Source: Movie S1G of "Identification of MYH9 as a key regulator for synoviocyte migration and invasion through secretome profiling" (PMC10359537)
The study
The authors profile proteins secreted by fibroblast-like synoviocytes from patients with rheumatoid arthritis (RA-FLSs), and test what one of them, MYH9 (heavy chain of non-muscle myosin IIA), does in these cells, using siRNA and blebbistatin, an inhibitor of non-muscle myosin II.

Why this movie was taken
It belongs to a real-time wound assay comparing vehicle, 0.5 µM and 1 µM blebbistatin; this file should be 1 µM. Cultured RA-FLSs were scratched with a pipette tip and filmed live. Single panel, phase contrast, no fluorescent marker. The printed clock (h:min:s) runs from 0:10:55 to 16:31:03, about 10 min per frame. No scale bar. The red border and the white 'File not found' text at top left are overlays, not part of the sample.

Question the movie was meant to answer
How do the cells behave around a scratch wound in the presence of blebbistatin, and what happens to the cell-free gap over about 16 h?

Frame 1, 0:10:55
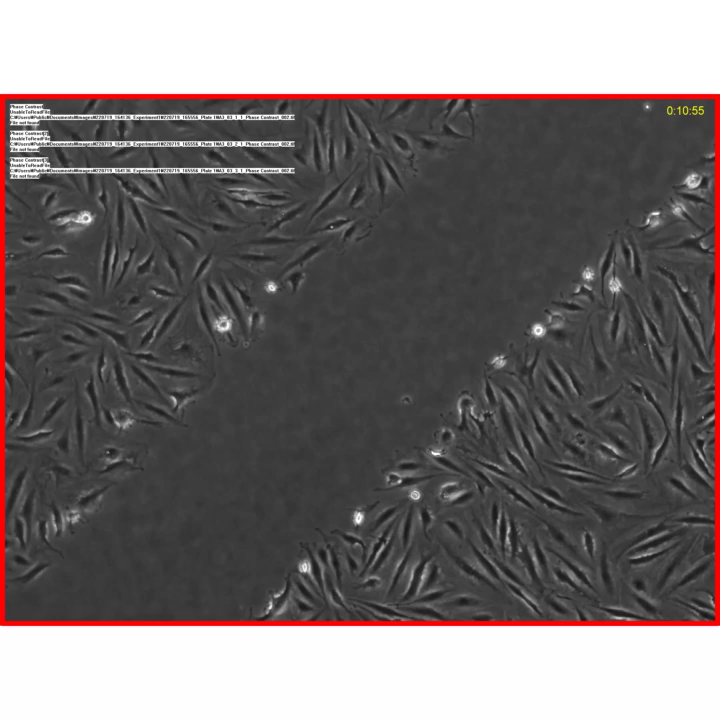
Fibroblast-like synoviocytes line the joint, and in rheumatoid arthritis they become aggressive, migrating into and damaging cartilage. In culture they crawl as single mesenchymal cells: actin polymerisation pushes a lamellipodium forward, new adhesions grip the substrate, and non-muscle myosin II, including the MYH9-based IIA form, pulls on actin filaments to mature those adhesions, hold the cell's polarity and retract its rear. The scratch gives cells at the margin free space to enter. Blebbistatin traps myosin II in a state that binds actin weakly, so the movie asks how well the cells can fill the gap with contractility reduced. At the presumed 1 µM, a low dose compared with those often used, inhibition is probably partial.

The sheet is freshly wounded and has not yet mounted a visible response. The gap is almost bare, apart from a small remnant that is probably debris or a cell fragment. Along both margins, some cells are rounded and phase-bright or crumpled with ragged processes, probably because the tip tore or partly detached them. Behind them, the cells remain spread, spindle-shaped and locally aligned in bundles, as expected of dense fibroblasts. They show no obvious drug effect, though one frame without a control cannot exclude one.

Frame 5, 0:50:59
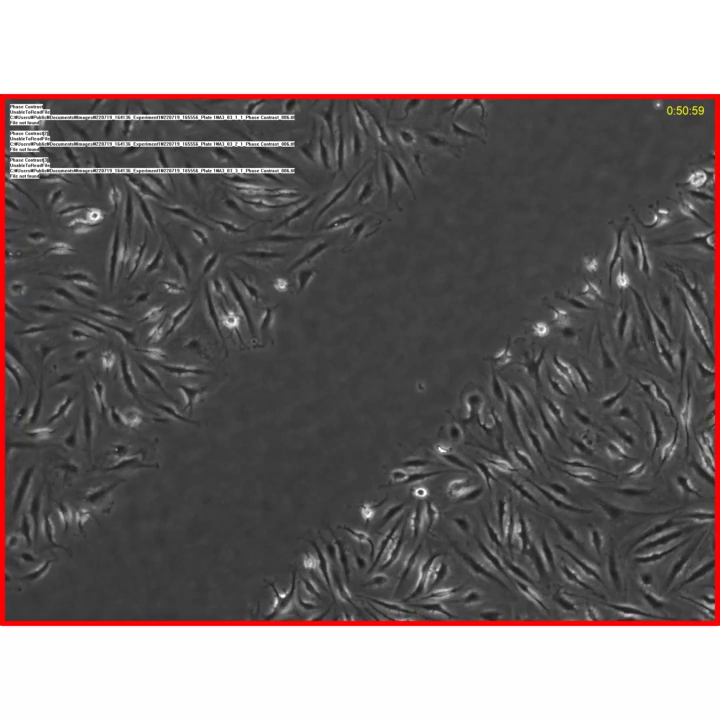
The wound edge is only starting to respond, and neither margin has advanced measurably: both shift together with the rest of the field, which is stage drift, not migration. Some margin cells now extend thin processes or faint, fan-like lamellae toward the bare substrate, so actin-driven protrusion is at work, but their cell bodies have not followed. A few torn cells look less phase-bright, perhaps because they are re-spreading, while others stay round.

The clearer change is inside the sheet on both sides. Scattered spindle cells have become narrower with brighter, more irregular borders, mostly in the last 20 min, suggesting that their bodies are thickening or their edges drawing in. Neighbours change unevenly, so focus alone is an unlikely cause. Blebbistatin is not needed to explain it: in the well taken to be the vehicle control, filmed on the same clock, compact bright bodies increase to about the same extent over these 40 min. Something the wells share, such as fresh medium, handling or a change of temperature, is the likelier trigger.

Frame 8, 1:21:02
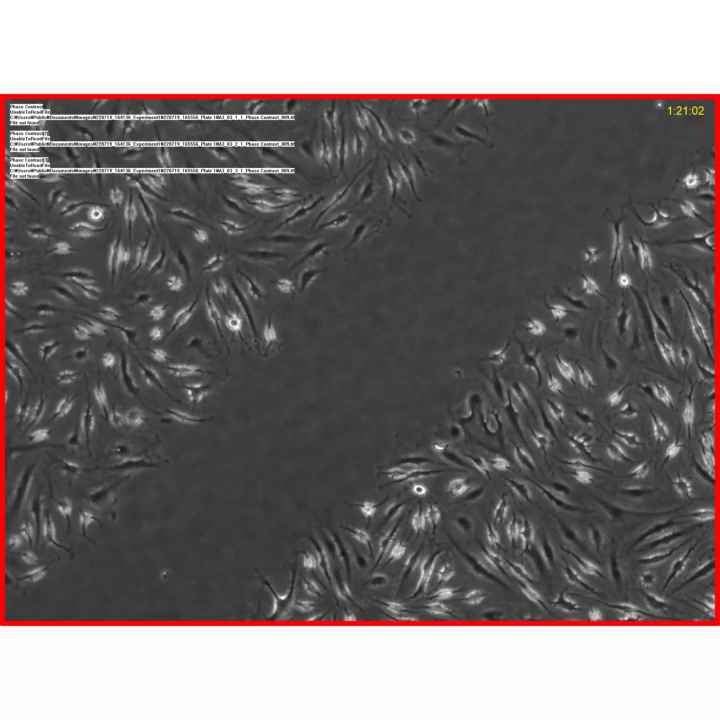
The synoviocytes are drawing in their bodies across the sheet faster than they are entering the wound. More spindle cells on both sides, even well behind the margins, have become shorter, thicker and brighter over these 30 min. Many keep thin, dark spikes, and one deep in the sheet has become star-shaped. The change builds steadily and patchily beside cells that stay flat and aligned, supporting real retraction over a focus shift.

The spikes are probably processes or retraction fibres still held by adhesions as the lamella withdraws. The vehicle well is rounding in just the same way, so slack actin caused by the drug is a poor explanation. A stress-driven contraction shared by the wells is likelier: in other cells, raised contractility makes spread cells round up and leave retraction fibres behind (PMC10165398). That would need working myosin, which a low dose probably leaves.

Margin cells have lengthened slender processes into the gap, so protrusion continues and the bare strip has begun to narrow, but most bodies have not followed. One round, torn cell on the left-hand margin has dimmed and grown lobes and short processes, so it is starting to re-spread, while other margin cells stay compact and bright.

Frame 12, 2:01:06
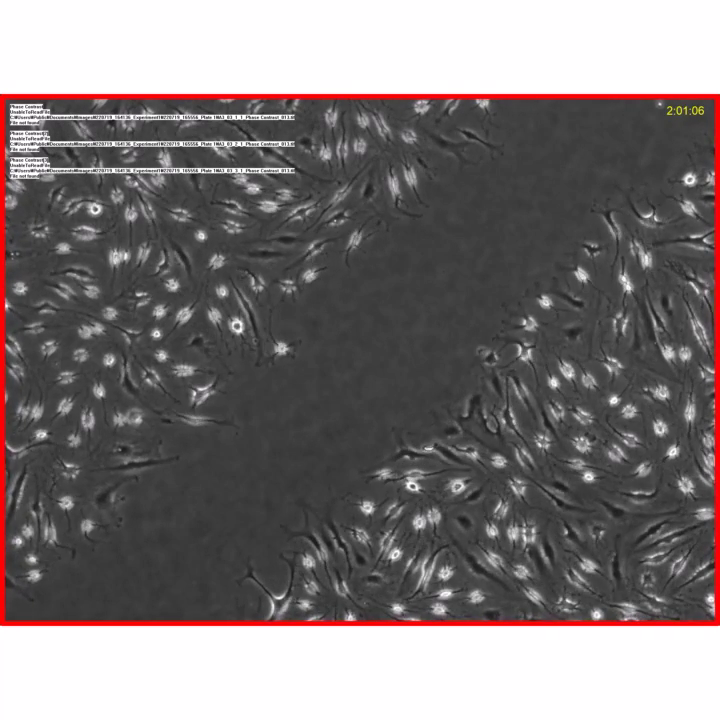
The synoviocytes continue to collapse toward a star-like shape, and this is now common on both sides of the wound. Many former spindles have become compact, phase-bright bodies with thin dark processes radiating from them, while some neighbours remain long and aligned. The processes stay extended as the bodies shrink, so cell ends are probably still anchored while the sheet-like cytoplasm between them withdraws. Vehicle-treated cells have reached the same shape at the same time, so this is not a sign of lowered actomyosin tension; it is more likely a stress response of the whole culture.

The wound edge is nevertheless on the move. Margin cells have pushed slender processes farther into the gap, one with a clearly forked tip, and the bare strip is now about a sixth narrower than at the start, by almost the same distance as in the vehicle well. Processes lead and most bodies lag, but one left-margin cell has begun to carry its bright body forward behind a long process.

One round cell just behind the right-hand margin has lengthened and become two-lobed. That sequence suggests division, although two separate daughters are not yet resolved.

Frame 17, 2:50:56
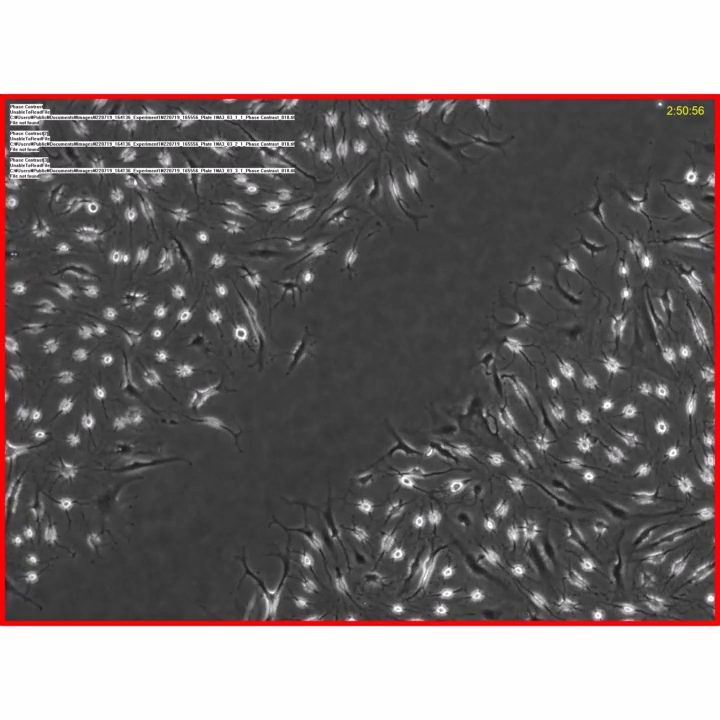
The two populations are diverging: margin synoviocytes are re-extending into free space, while many cells inside the sheet draw in further, to small, bright, almost round bodies with fine processes. On both margins, several cells that were compact and bright are now darker and branched, so probably flatter, with forked arms reaching into the gap. This re-spreading narrows the bare strip quickly: about a quarter of its width is now covered, counting arms.

Bodies move too. One star-shaped cell already lying off the left-hand margin stayed bright until about 2:30, then within roughly 10 min became a thin, flat spindle. Its body shifted by only about its own rounded diameter, so this is mainly re-spreading. A neighbour lower on that margin has meanwhile carried its body on into the gap along a long leading process, trailing a thin tail.

The two-lobed cell behind the right-hand margin separated into two bright bodies between about 2:20 and 2:50, so at least one cell divides even during the collapse. Its furrow probably had enough working myosin II.

The vehicle well shows the same compact interior, branched margin and distance covered, so free space or crowding, not the drug, most likely sets the margin–interior difference.

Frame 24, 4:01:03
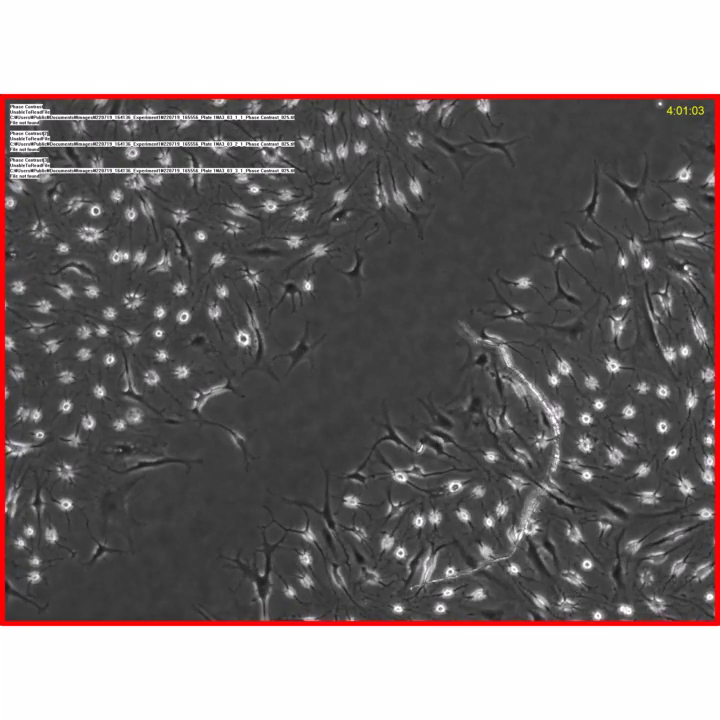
The margin synoviocytes keep flattening into branched, multi-armed cells, while the interior cells have mostly stopped changing and stay compact with fine anchored processes. On both sides of the wound, several margin cells that were bright at 2:50 are now dark and thin, with three or more arms. Rounding is therefore reversible where there is free substrate, so these cells can still polymerise actin and make adhesions.

The edge is advancing, but cells differ. The cell that flattened off the left-hand margin has changed from a spindle to a star, and its body has barely moved since, perhaps because protrusions pointing different ways compete. The cell below it has moved its body about another half cell length into the gap behind a single leading process, so a dominant front and rear transport are possible here.

The bare strip has lost roughly 40% of its original width. Arms account for much of this, but several cell bodies now lie inside the former gap. The vehicle well has covered the same distance, and its edge cells branch in the same way, so branching and stalling cannot be assigned to weakened myosin II. The long segmented strand is a drifting fibre, not a cell process.

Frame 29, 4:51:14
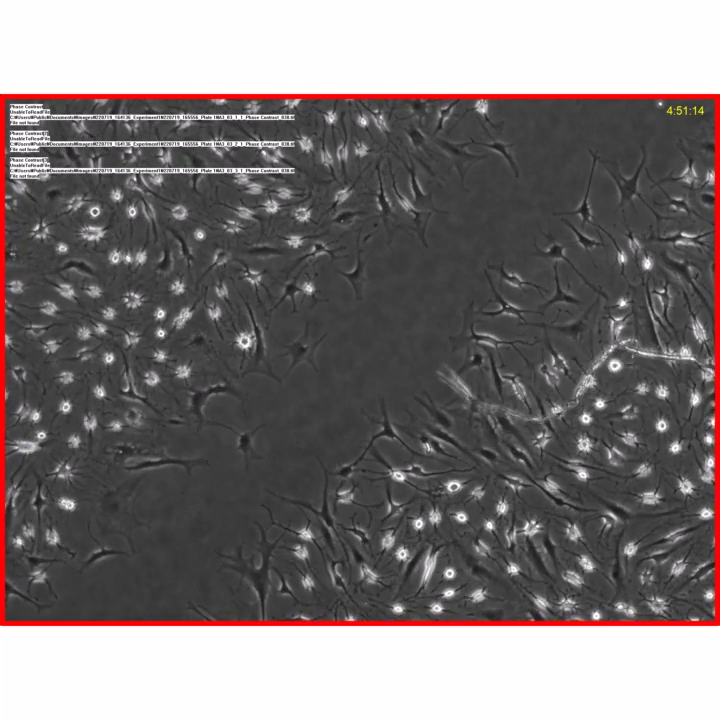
Re-spreading is moving back from the wound edge, so recovery is no longer confined to the outermost synoviocytes. Cells one or two rows behind the margins have flattened into dark, elongated or star-shaped bodies. A cluster at the upper end of the left-hand margin stayed bright until about 4:31, then lengthened. Most deeper cells remain compact, which supports free space or relieved crowding as one trigger, though gradual recovery from early stress could add to it.

The travelling left-margin cell shows how a crawl can end. Its body had covered about a full cell length since 1:21; by about 4:21 it shortened into a dark star with arms pointing several ways, still tied to the margin by a thin trailing process, and then it stopped. The other star nearby has also stayed in place. Both probably have adequate actin protrusion but have lost a dominant front, as sparse fibroblasts often do while exploring. The bare strip is nonetheless close to half its original width, as more cells at both margins reach in.

Behind the right margin, one cell has rounded and lost its obvious processes since about 4:31. It could be entering mitosis or detaching; no division of this cell is visible yet.

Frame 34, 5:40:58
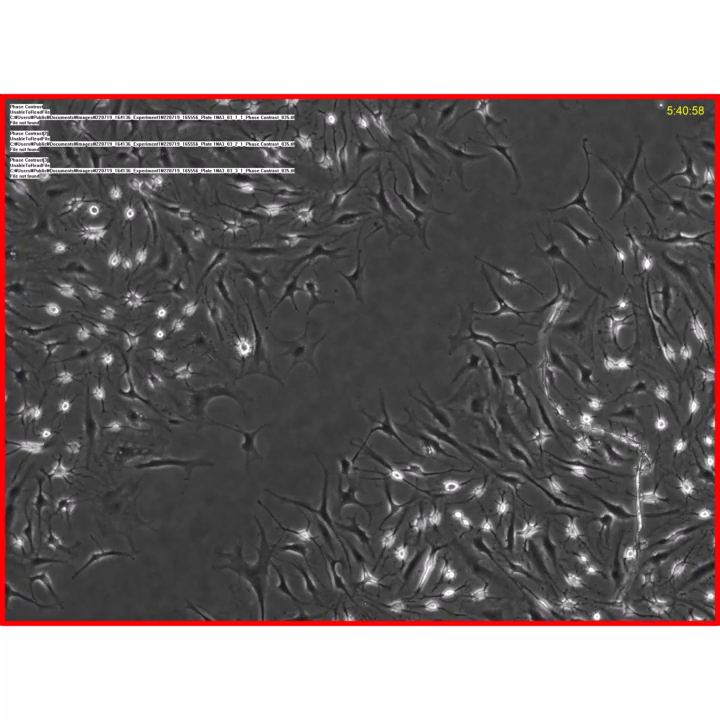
Re-spreading has now reached the interior, and another synoviocyte is dividing. The round cell behind the right-hand margin stayed round until about 5:00, became oval by 5:10, and from 5:20 appears as two bright lobes still side by side at 5:40. That sequence favours mitosis over the detachment I had left open. A second round cell, deeper in the sheet on that side, has also become two-lobed since about 5:20. Furrowing normally relies on a myosin II ring, so enough contractility probably remains to cleave a cell, as partial inhibition would allow, though I cannot see whether the daughters have fully separated.

Many interior cells, most clearly left of the wound, have turned from compact and bright to darker and elongated. Free space therefore cannot be the only trigger. The vehicle well recovers over the same hours, so gradual recovery from an early stress explains this better than adaptation to the drug. At the margins, arms keep remodelling and the advance has slowed, with about half of the original gap width now covered.

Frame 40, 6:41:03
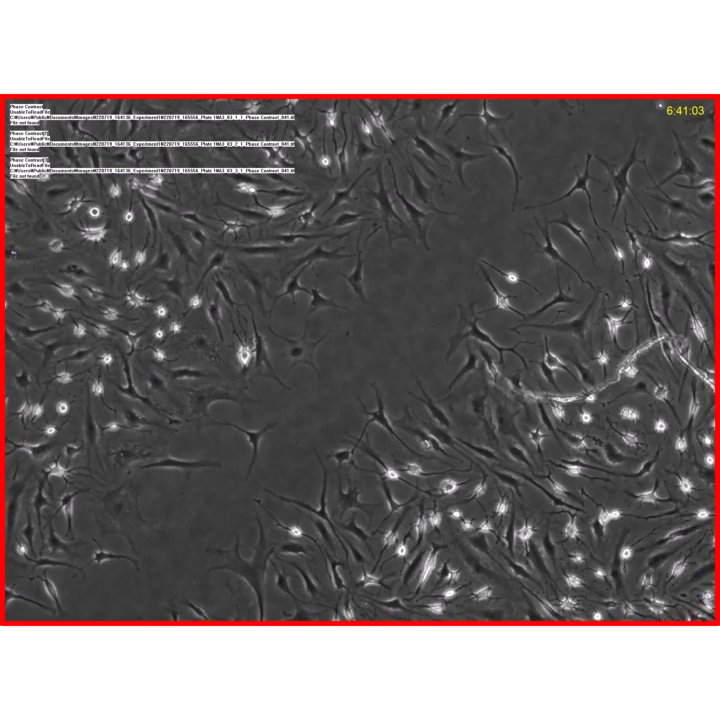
More synoviocytes behind the right-hand margin are now dividing, and they show the whole change of shape. One flat, dark cell at 5:50 had rounded by 6:00, stayed round for about half an hour and became two-lobed by 6:41. A neighbour deeper in the sheet drew up from a spindle over the same first minutes, still attached by long processes, and became two-lobed by 6:41. Mitotic rounding and furrowing normally rely on actomyosin tension, so myosin II is probably only partly inhibited, though I cannot tell whether these cells complete abscission. The first pair I noted on this side now appears as two separate bodies, one overlain by the fibre, which supports completed cleavage there.

Two right-margin cells lying side by side have also rounded onto thin processes: a spindle since about 5:50 and a branched cell since about 6:20, perhaps for mitosis. Their neighbours stay spread, and one above them has sent a long arm into the gap. The star near the left-hand margin keeps remodelling its arms but barely moves. Narrowing is slower in this hour than during the first four, and a little over half of the original width is now covered; the vehicle well slows in the same way.

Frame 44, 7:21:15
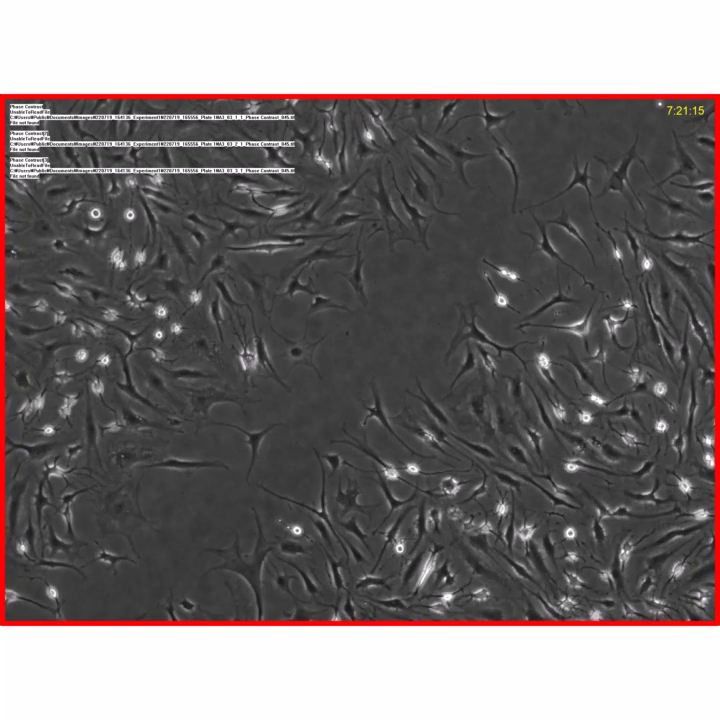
Mitosis is continuing among the synoviocytes of the right-hand side, and it now includes cells at the edge itself. Of the two margin cells that had rounded side by side, the former spindle became oval by 7:11 and clearly two-lobed by 7:21, while the branched one is still round on its arms, so its mitosis remains only likely. A round cell deeper in the sheet divided into two lobes between 7:11 and 7:21, and at least two others have rounded up.

The cells that were two-lobed at 6:41 lost their bright, rounded form within about 10 min and are now dark, with extended arms. Such fast re-spreading shows that adhesion and actin protrusion recover promptly after mitosis; furrowing probably still has enough myosin II, although phase contrast cannot prove that abscission is complete.

Many compact cells farther back also flattened, with no two-lobed stage seen, so the sheet's recovery continues. The spread margin cells mostly adjust their arms in place, and the star off the left-hand margin is almost unchanged. The remaining gap, a little over 40% of its first width, hardly narrowed in these 40 min: division adds cells without driving advance at this moment.

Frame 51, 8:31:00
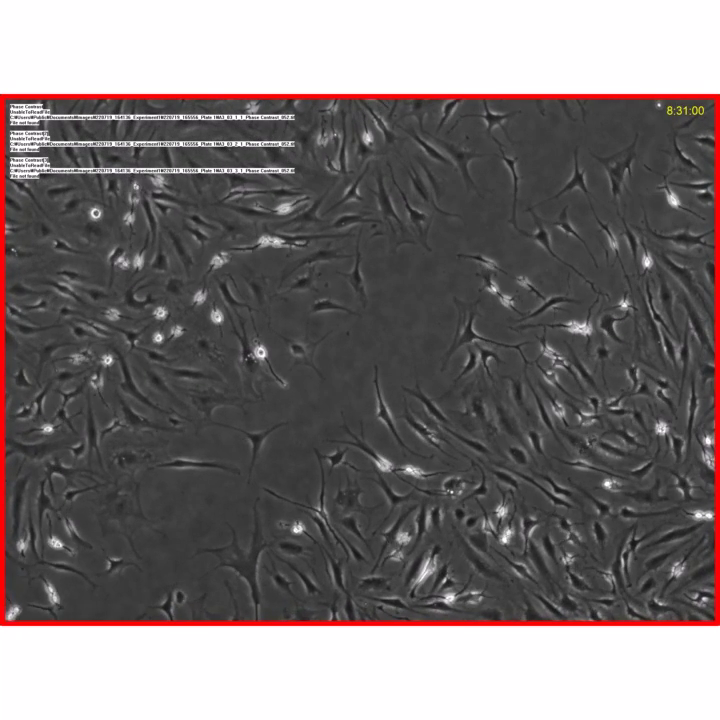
The synoviocytes are dividing on both sides of the wound, so mitosis is not peculiar to the right. In the right-hand sheet, a branched, spread cell near the edge rounded by 7:30, stayed round until about 7:50 and was two-lobed by 8:11. The branched margin cell that had stayed round on its arms lengthened from about 7:41 and has split into two bodies, confirming the mitosis I suspected; its neighbour's daughters have moved apart along the old processes. On the left, one cell became two-lobed by about 8:21 and a margin cell has just rounded, probably for mitosis. Several of these changes took an hour or so, which argues against a broad block of furrowing, consistent with partial inhibition.

Cells in the vehicle well divide through these hours too, so neither the drug nor a release from it is needed to explain it. Resting cells could not yet have entered a whole new cycle, so these were probably cycling already.

One right-margin star has lengthened into a spindle with a long process into the gap, suggesting a dominant front, but its body has barely moved. The star off the left-hand margin is nearly static, and the edges advance only slowly, with about 40% of the first width still bare.

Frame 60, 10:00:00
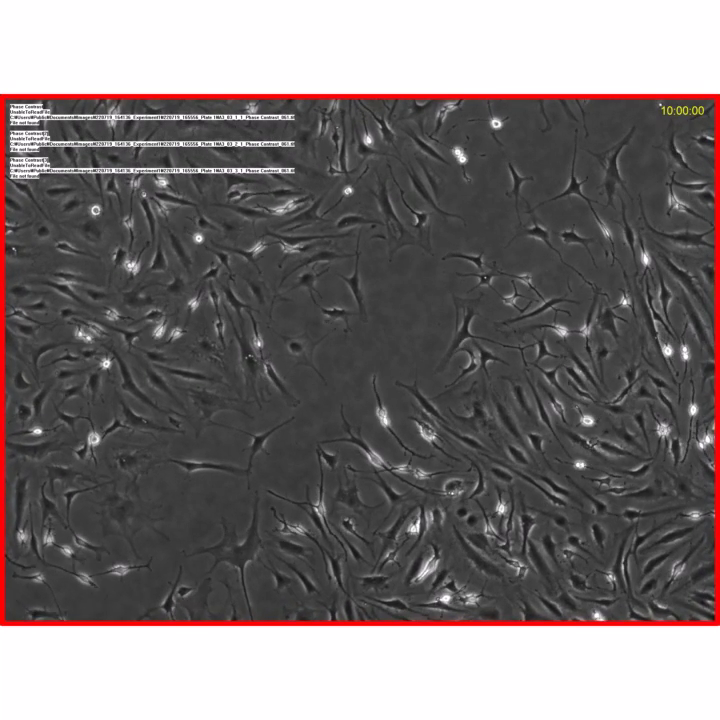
Division overtakes one of the synoviocytes that looked ready to migrate. The right-margin spindle with a long process into the gap shortened, was round by about 9:11, then elongated by 9:51, so my hint of a dominant front came to nothing. It is probably in mitosis, though I cannot resolve its daughters. Rounding gives up the spread, adherent shape that crawling needs, so cycling edge cells pause.

Afterwards, division can carry cells forward. The left-margin cell that had just rounded was two-lobed by 9:01 and separated by 9:31; the outer daughter spread along the mother's process as a dark spindle lying well farther into the gap. In other cells, daughters re-spread along retraction fibres left by the mother (PMC7614879).

Deeper in the right-hand sheet, one cell was round by 8:51, two-lobed by 9:31 and flattened by 9:51. Others have since rounded or become two-lobed, some still on long processes, as have cells beside the upper gap. Repeated cleavage and fast re-spreading again fit partial inhibition.

Non-dividing edge cells mostly remodel arms, and the three-armed cell in the lower gap has reoriented with little body movement. Still, about two thirds of the original gap width is now covered.

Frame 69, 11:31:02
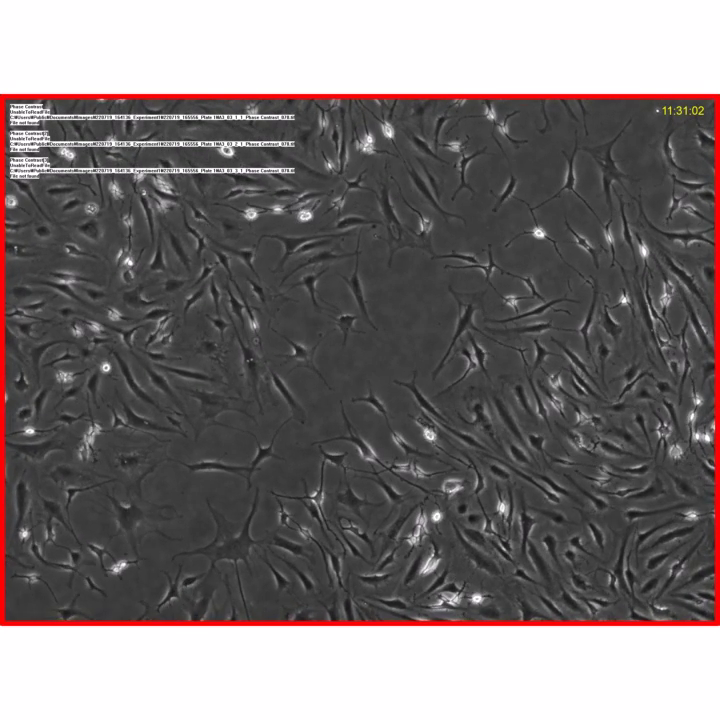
Division continues, and its products re-spread in and around the wound as it keeps filling. The right-margin synoviocyte I suspected of mitosis is replaced by two dark, branched bodies lying end to end, which supports cleavage there. In the left-hand sheet, a cell round at 10:00 was two-lobed by 10:10 and flat by 10:30. Paired cells in the upper gap have also spread into spindles and stars, while a star-shaped cell beside them has drawn up onto long processes, probably for mitosis. Many bright cells deep on the right have flattened, and new ones have rounded on the left. Not every round cell is cycling normally: one in the left sheet has stayed round throughout, so it may be arrested or dying.

At the left margin, a fan-shaped cell has become a star with little body movement, so single cells still pause. As a population the cells advance: about 70% of the original gap width is now covered, and cell bodies stand well inside it from both sides. The edges have travelled as far as those of the vehicle well in the same time, so this field gives no sign that weakened myosin II is stalling them.

